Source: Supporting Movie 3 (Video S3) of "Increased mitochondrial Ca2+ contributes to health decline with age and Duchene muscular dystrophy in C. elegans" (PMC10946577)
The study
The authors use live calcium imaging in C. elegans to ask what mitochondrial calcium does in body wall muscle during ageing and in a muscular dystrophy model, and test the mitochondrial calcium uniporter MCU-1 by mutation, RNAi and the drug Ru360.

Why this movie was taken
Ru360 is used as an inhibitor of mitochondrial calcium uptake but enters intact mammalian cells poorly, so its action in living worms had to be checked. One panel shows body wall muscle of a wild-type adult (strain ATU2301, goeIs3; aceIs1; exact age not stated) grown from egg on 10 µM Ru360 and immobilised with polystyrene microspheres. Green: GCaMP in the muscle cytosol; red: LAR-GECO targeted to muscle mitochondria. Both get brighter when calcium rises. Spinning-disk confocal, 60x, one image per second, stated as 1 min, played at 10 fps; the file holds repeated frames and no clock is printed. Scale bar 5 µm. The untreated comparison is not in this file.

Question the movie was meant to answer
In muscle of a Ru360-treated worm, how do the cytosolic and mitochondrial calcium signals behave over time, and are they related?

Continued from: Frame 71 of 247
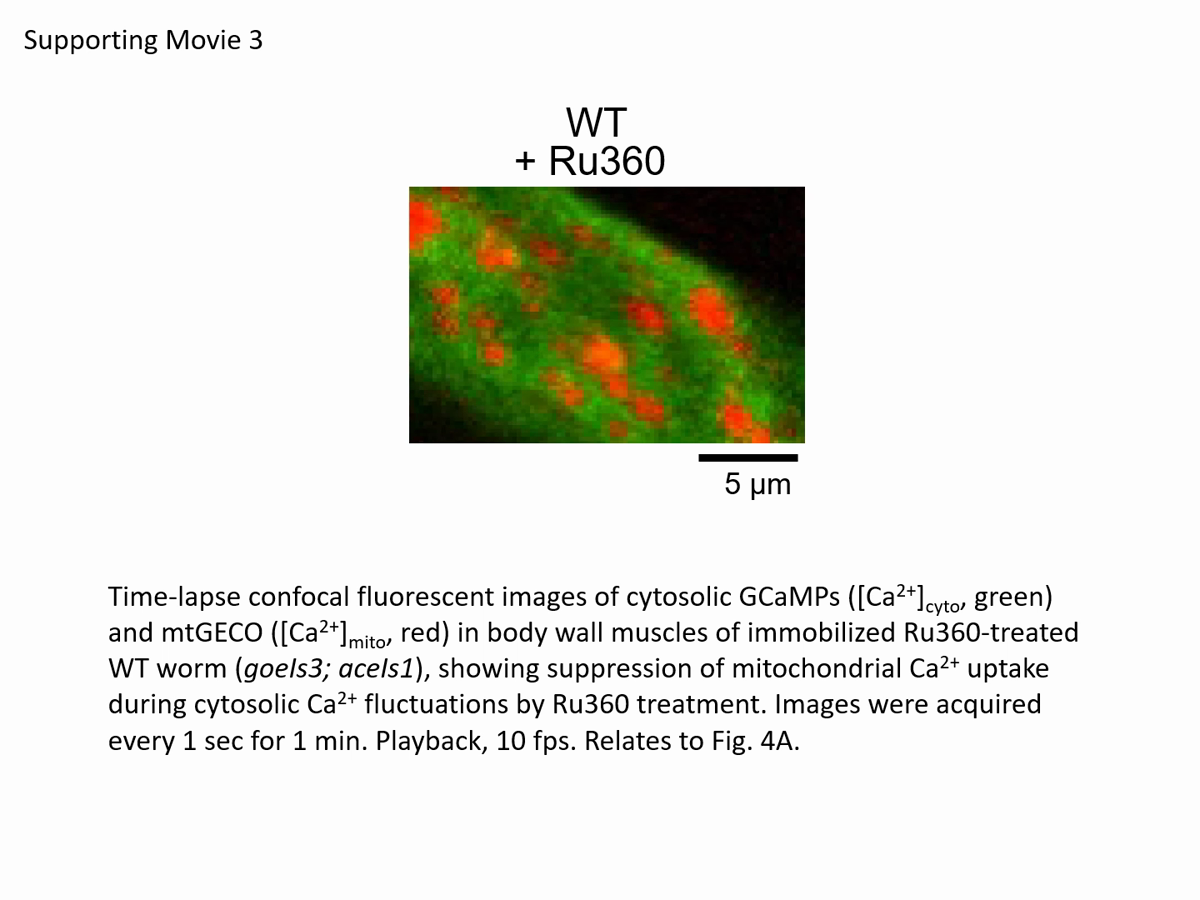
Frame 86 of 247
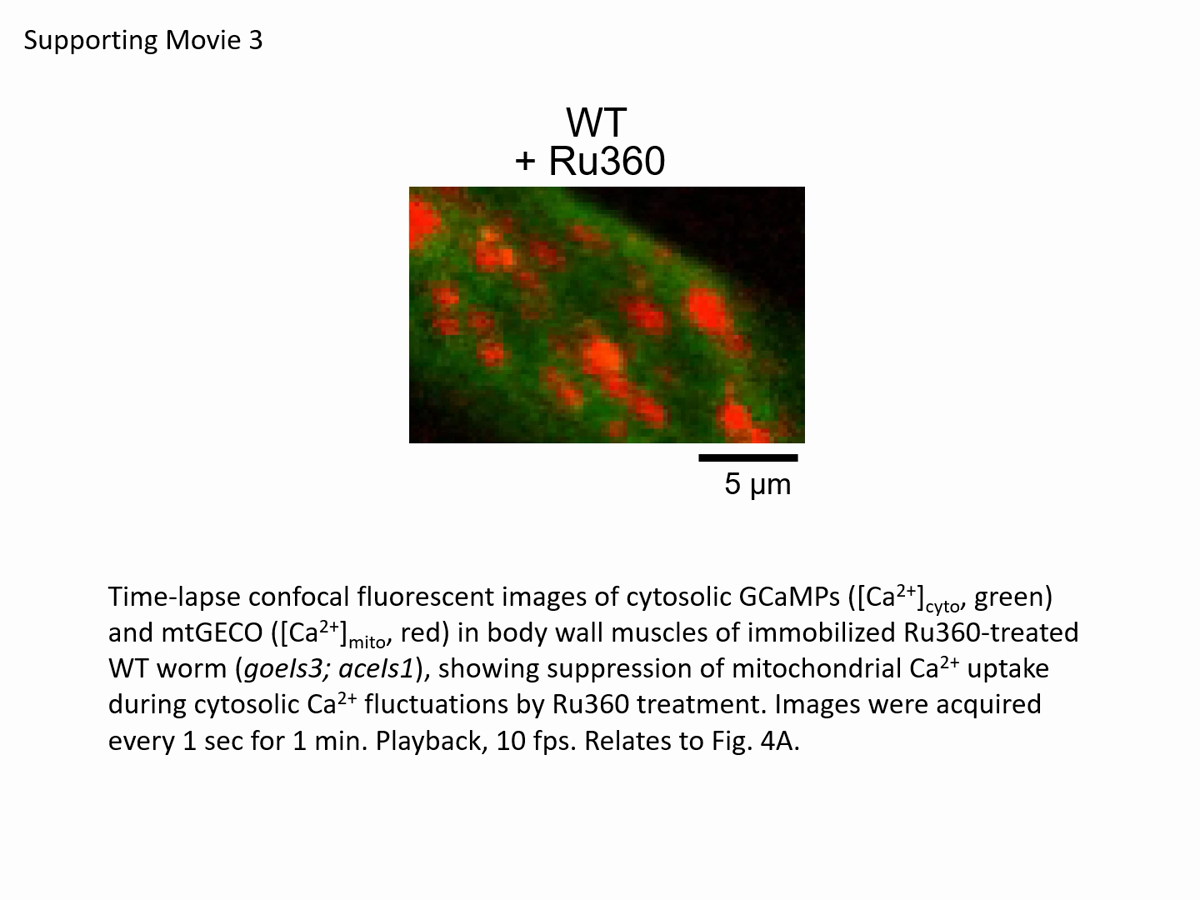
The muscle reaches the peak of its third cytosolic rise and clears about half of it, while its mitochondria again show no visible uptake. GCaMP peaks about a second after the last note, strong beside the mitochondrial cluster near one end, then fades throughout the cytosol over the next four seconds. Calcium remains clearly raised, with the outer edge still bright. This rise began from cytosol that had not recovered, yet it peaked no higher than the second, so SCA-1 and plasma-membrane exporters have roughly kept pace, or GCaMP is near its ceiling.

LAR-GECO stays nearly level through peak and recovery; the slightly crisper mitochondria late in the decay fit reduced GCaMP overlap or focus. Three rises without a matrix response or stepwise gain favour blocked MCU-1. LAR-GECO binds calcium weakly, with half-saturation near 12 µM for LAR-GECO1.2 (PMC4214425), so I should revise my saturation concern: display clipping is likelier than a saturated sensor, but small matrix rises could go undetected.

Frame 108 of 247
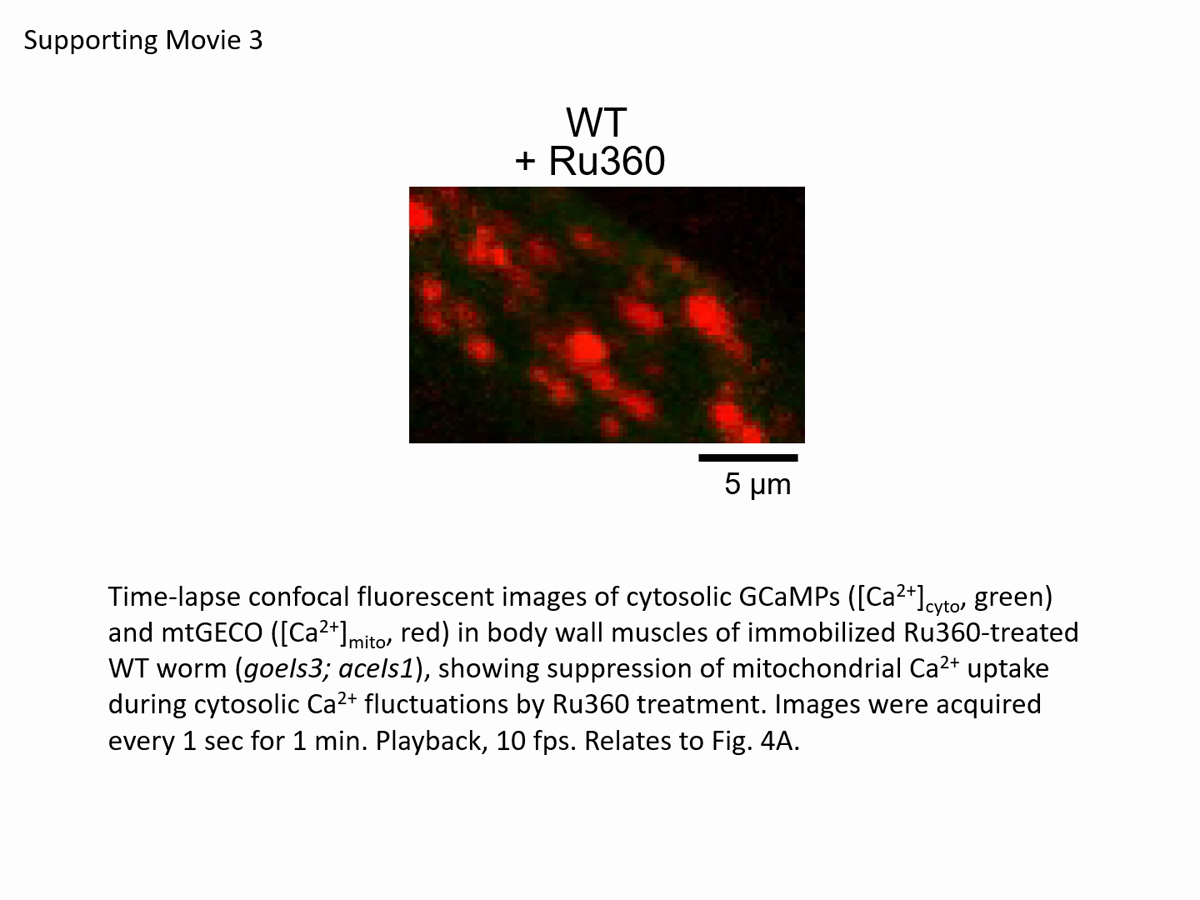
The muscle now relaxes to its lowest cytosolic calcium since the third rise, and its mitochondria neither gain nor lose visible signal. GCaMP fades steadily over five to seven seconds, first along the flank opposite the outer edge and last along the outer edge itself. About twelve seconds have passed since the third onset without a new rise, so excitation has probably paused, letting SCA-1 and plasma-membrane exporters bring calcium down.

Inner mitochondria shift along the muscle, the central one by about 0.9 µm, while the large one near the outer edge moves by only about a quarter of a micrometre, as relaxation of the contractile filaments could produce, though slow drift is possible. LAR-GECO looks slightly crisper as GCaMP overlap disappears, but shows no convincing delayed increase. Nor does it decline during this quiet period, as it might if the matrix had loaded calcium and were exporting it. Both fit blocked MCU-1, within the sensor's limited sensitivity.

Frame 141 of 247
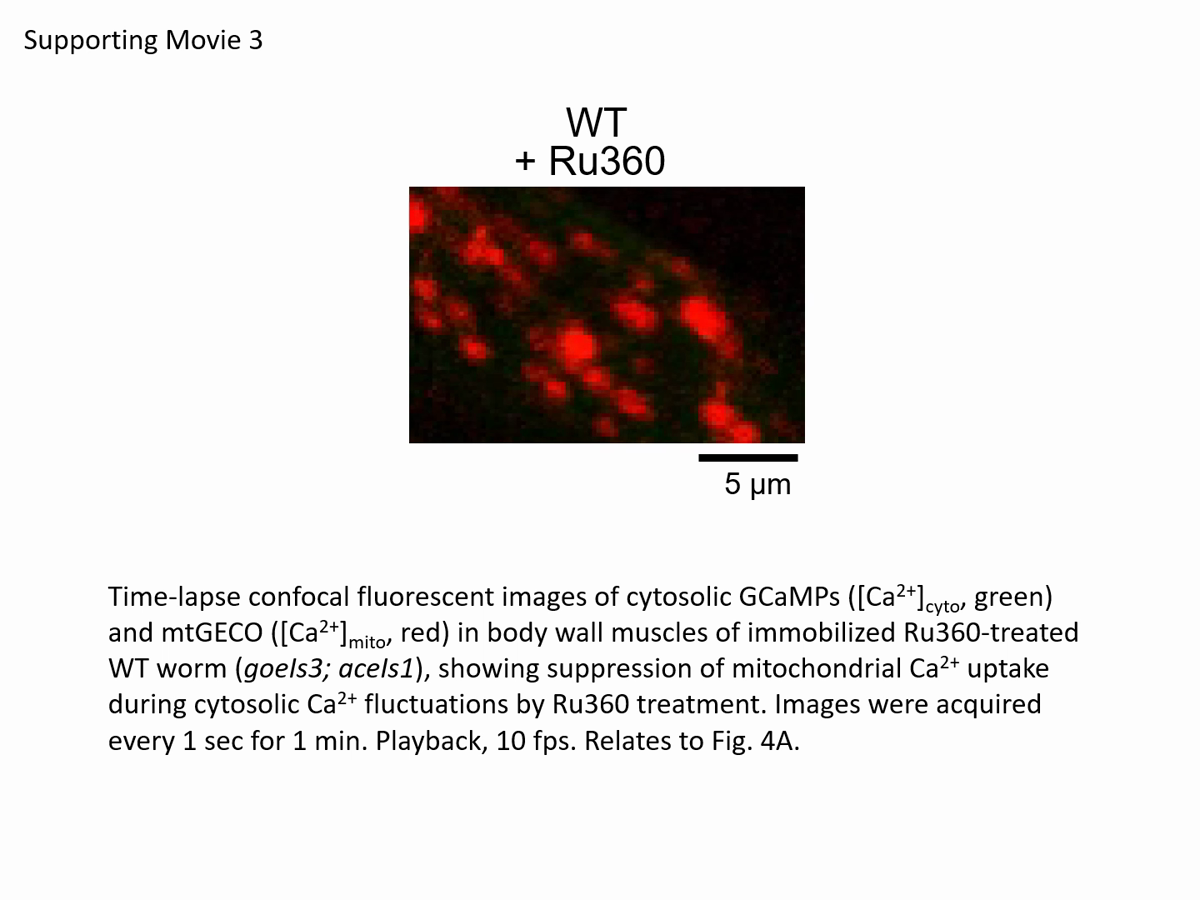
The strip along the flank opposite the outer edge now has its own calcium rise, while the mitochondria-rich muscle beside it stays near rest. GCaMP brightens there within about a second, peaks a second later, then fades to near baseline over four to five seconds. The signal drops off across a narrow border and does not spread between the mitochondria, so the strip is probably a neighbouring body wall muscle cell excited separately; a confined release inside one cell is possible but less likely, since calcium should diffuse across a few micrometres. This is the same strip that led the first rise by about two seconds, but this time the main muscle does not follow, so the neighbour's firing alone is not enough to recruit it.

LAR-GECO stays level, but these mitochondria met little calcium, so this rise hardly tests uptake. The steady signal over this quiet period mainly provides a baseline. Most mitochondria shift together by about a quarter to half a micrometre, as drift or a slight pull from neighbouring tissue would produce.

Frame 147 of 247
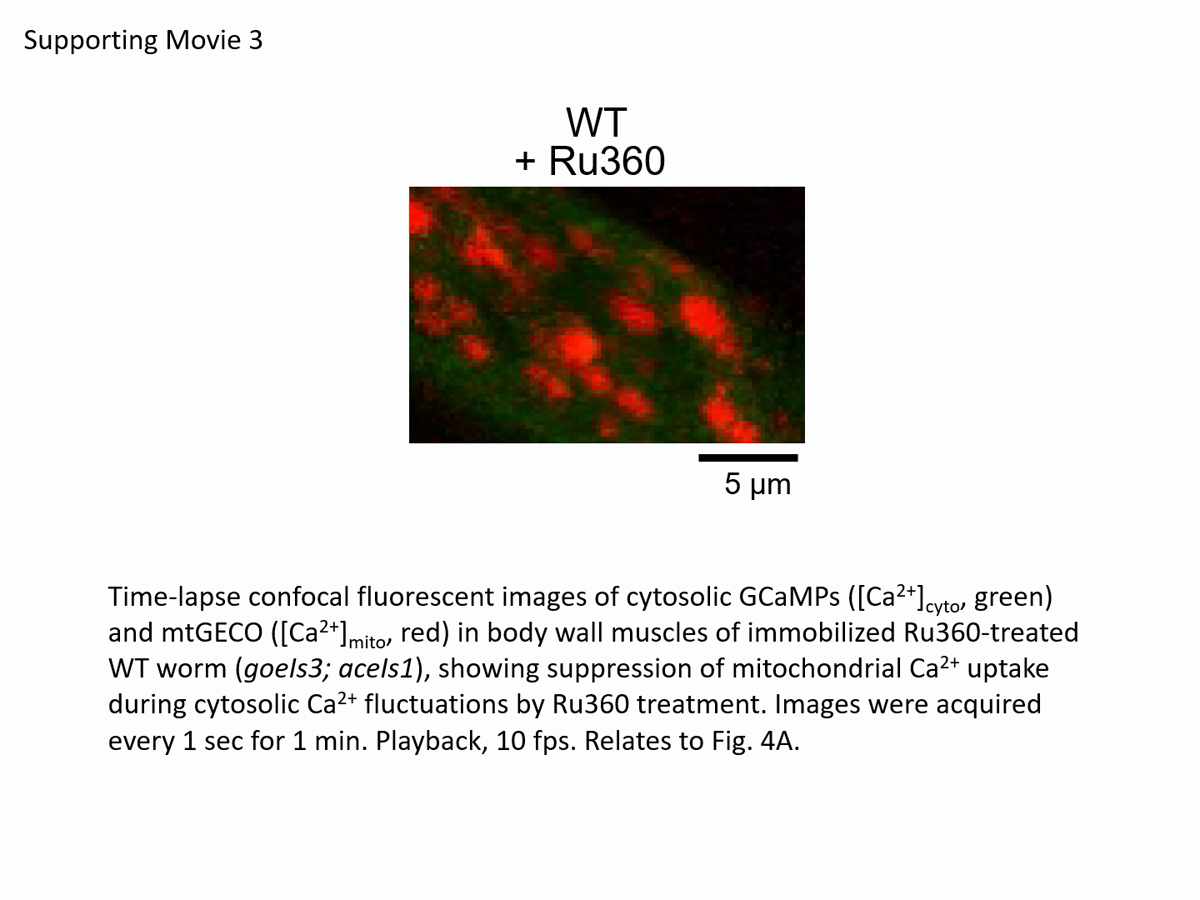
After a pause of roughly 25 seconds since its last onset, the mitochondria-rich muscle begins another cytosolic calcium rise, and its mitochondria do not visibly follow. GCaMP stays near rest at first, then lifts weakly along both flanks and between the mitochondria in the last acquired image, so this is only the foot of a rise, probably as new action potentials open EGL-19. The flank strip that last fired alone now rises with the rest. If it is a separate cell, shared motor neuron input or the gap junctions known to synchronise body wall muscles (PMC3793928) could recruit both; joint and solo firing in the same strip fits weak or variable coupling.

LAR-GECO does not increase in bright or dim mitochondria, and a few small ones look fainter, a difference within their image-to-image scatter. The long rest makes this a cleaner test from a stable baseline. It fits blocked MCU-1, but the rise has only begun, so delayed uptake is still untested here.

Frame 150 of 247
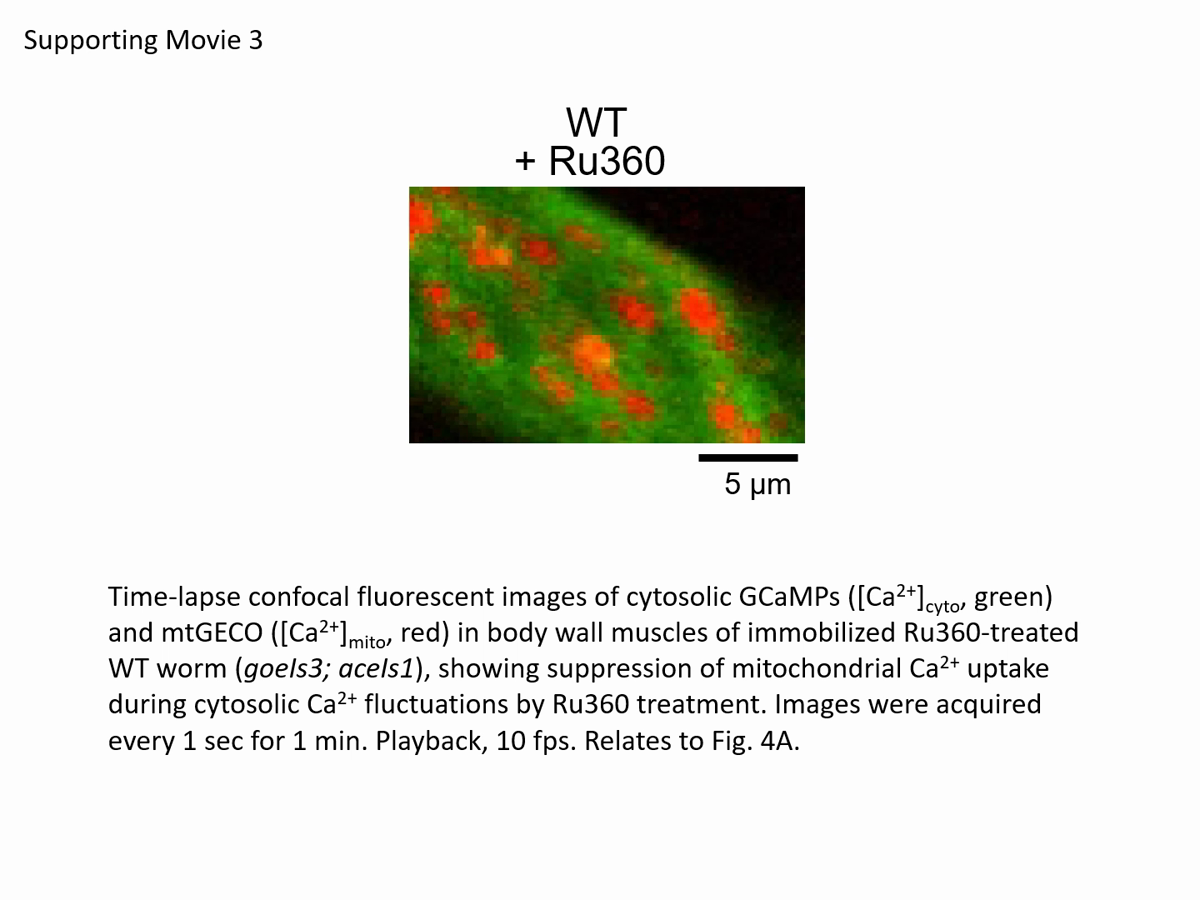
The mitochondria-rich muscle now undergoes the main part of its fourth cytosolic calcium rise, and the matrix still does not follow. GCaMP roughly triples throughout the cytosol and along both flanks within about one acquired image. After the long pause, a burst of action potentials through EGL-19, probably amplified by UNC-68, recruits the whole muscle almost at once, with the flank strip joining in.

The muscle probably contracts: the central mitochondrion slides along it by about 0.7 µm, and other inner ones by less, while the large one near the outer edge shifts slightly the opposite way, a shear that simple drift would not produce.

LAR-GECO does not brighten beyond the haze that follows GCaMP across the cytosol; mitochondria look less distinct against that haze without losing signal, and the central one changes hue with GCaMP overlap. This fits blocked MCU-1, but contraction moves mitochondria in this single plane and could mask a small uptake, so the plateau and decay remain the better test.

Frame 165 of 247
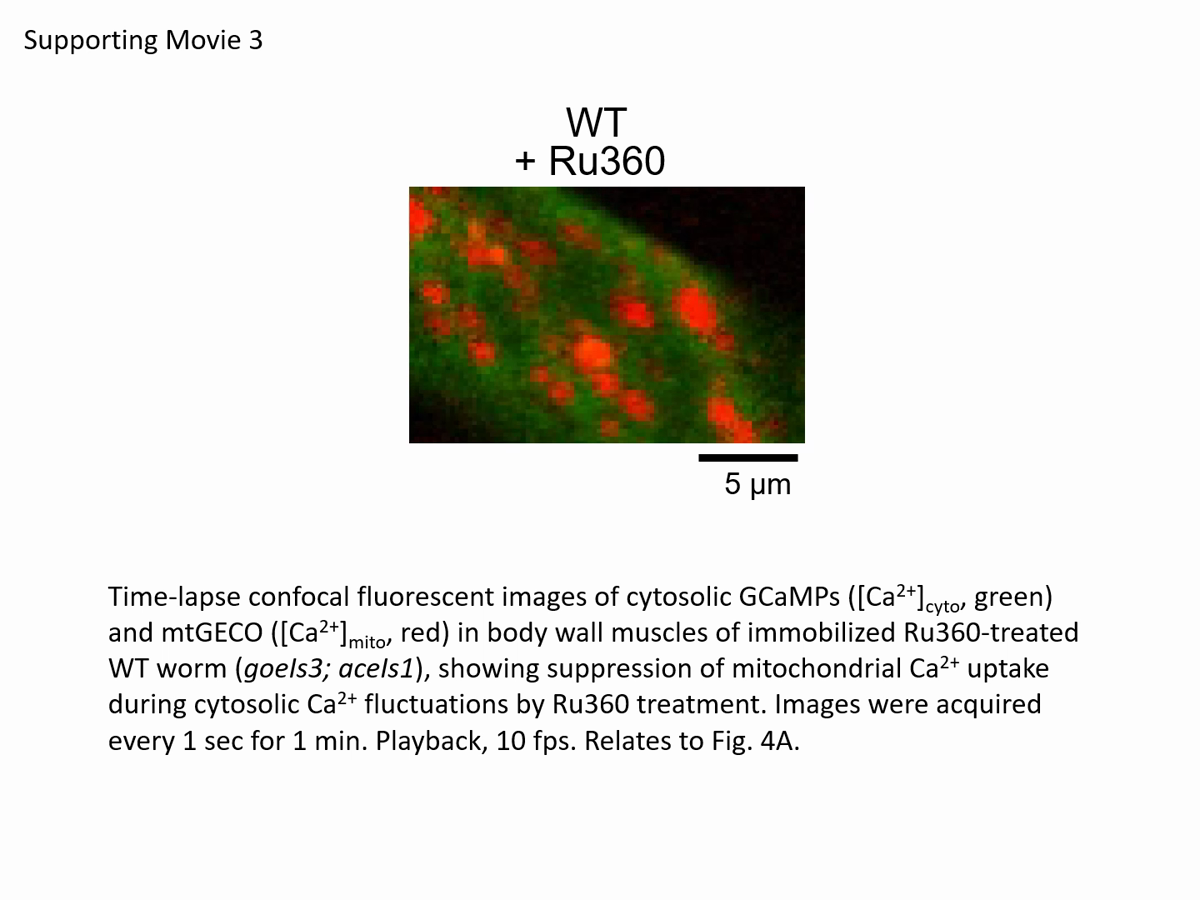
The muscle peaks and then clears about half of its fourth cytosolic calcium rise, while its mitochondria show no convincing uptake. GCaMP brightens slightly further over the first second, especially around the mitochondrial cluster near one end, then fades throughout the cytosol and the flank strip over about four seconds. Calcium remains clearly raised across the muscle. The time course resembles that of earlier recoveries, so SCA-1 and plasma-membrane exporters probably still work as before after four rises under Ru360.

The mitochondria hardly slide back as calcium falls. The filaments may still be contracted because calcium is not yet at rest, and inner mitochondria also moved back late after the third rise; otherwise, part of the shift I attributed to contraction at frame 150 was drift.

This steadier position makes the plateau a fairer test than the onset. LAR-GECO does not climb with the GCaMP peak, and mitochondria look crisper only as GCaMP fades, as reduced overlap predicts. That fits blocked MCU-1, although a small delayed uptake could look similar in this merged view.

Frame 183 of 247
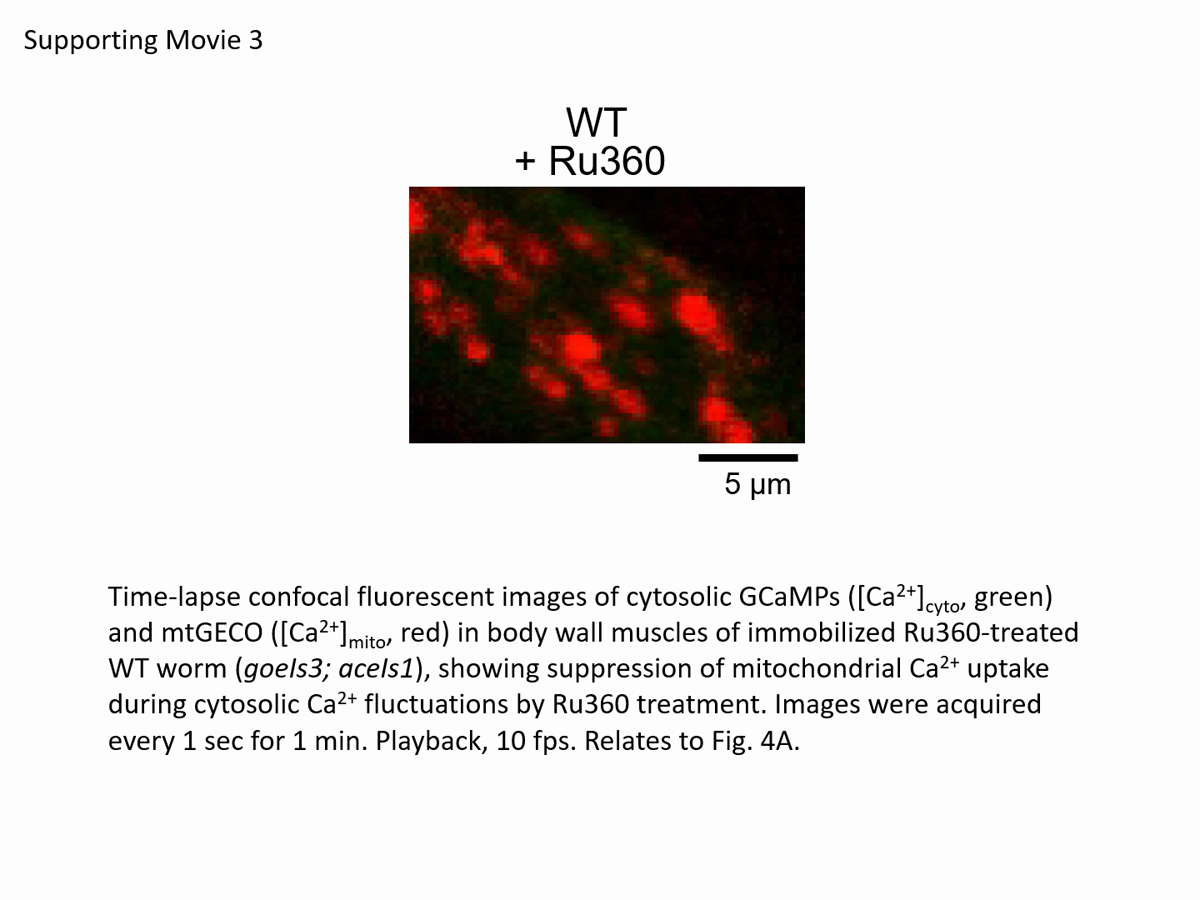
The muscle finishes clearing its fourth cytosolic calcium rise and relaxes, while its mitochondria again show no convincing delayed uptake. GCaMP falls fastest over the first two seconds, between the mitochondria and along the flank strip, then more slowly to a faint residue about six seconds after the last note. SCA-1 and plasma-membrane exporters working on a shrinking calcium load would produce this.

As calcium falls, the central mitochondrion slides gradually by about 0.6 µm along the muscle, and inner neighbours move less, while the large one near the outer edge barely moves. The same late, uneven movement followed the third rise, so filament relaxation is now more likely than the drift I considered at frame 165.

Mitochondria look crisper and the central one loses its mixed hue as GCaMP overlap disappears and focus probably improves. No LAR-GECO rise clearly exceeds that effect, which fits blocked MCU-1, though a small gain cannot be excluded.

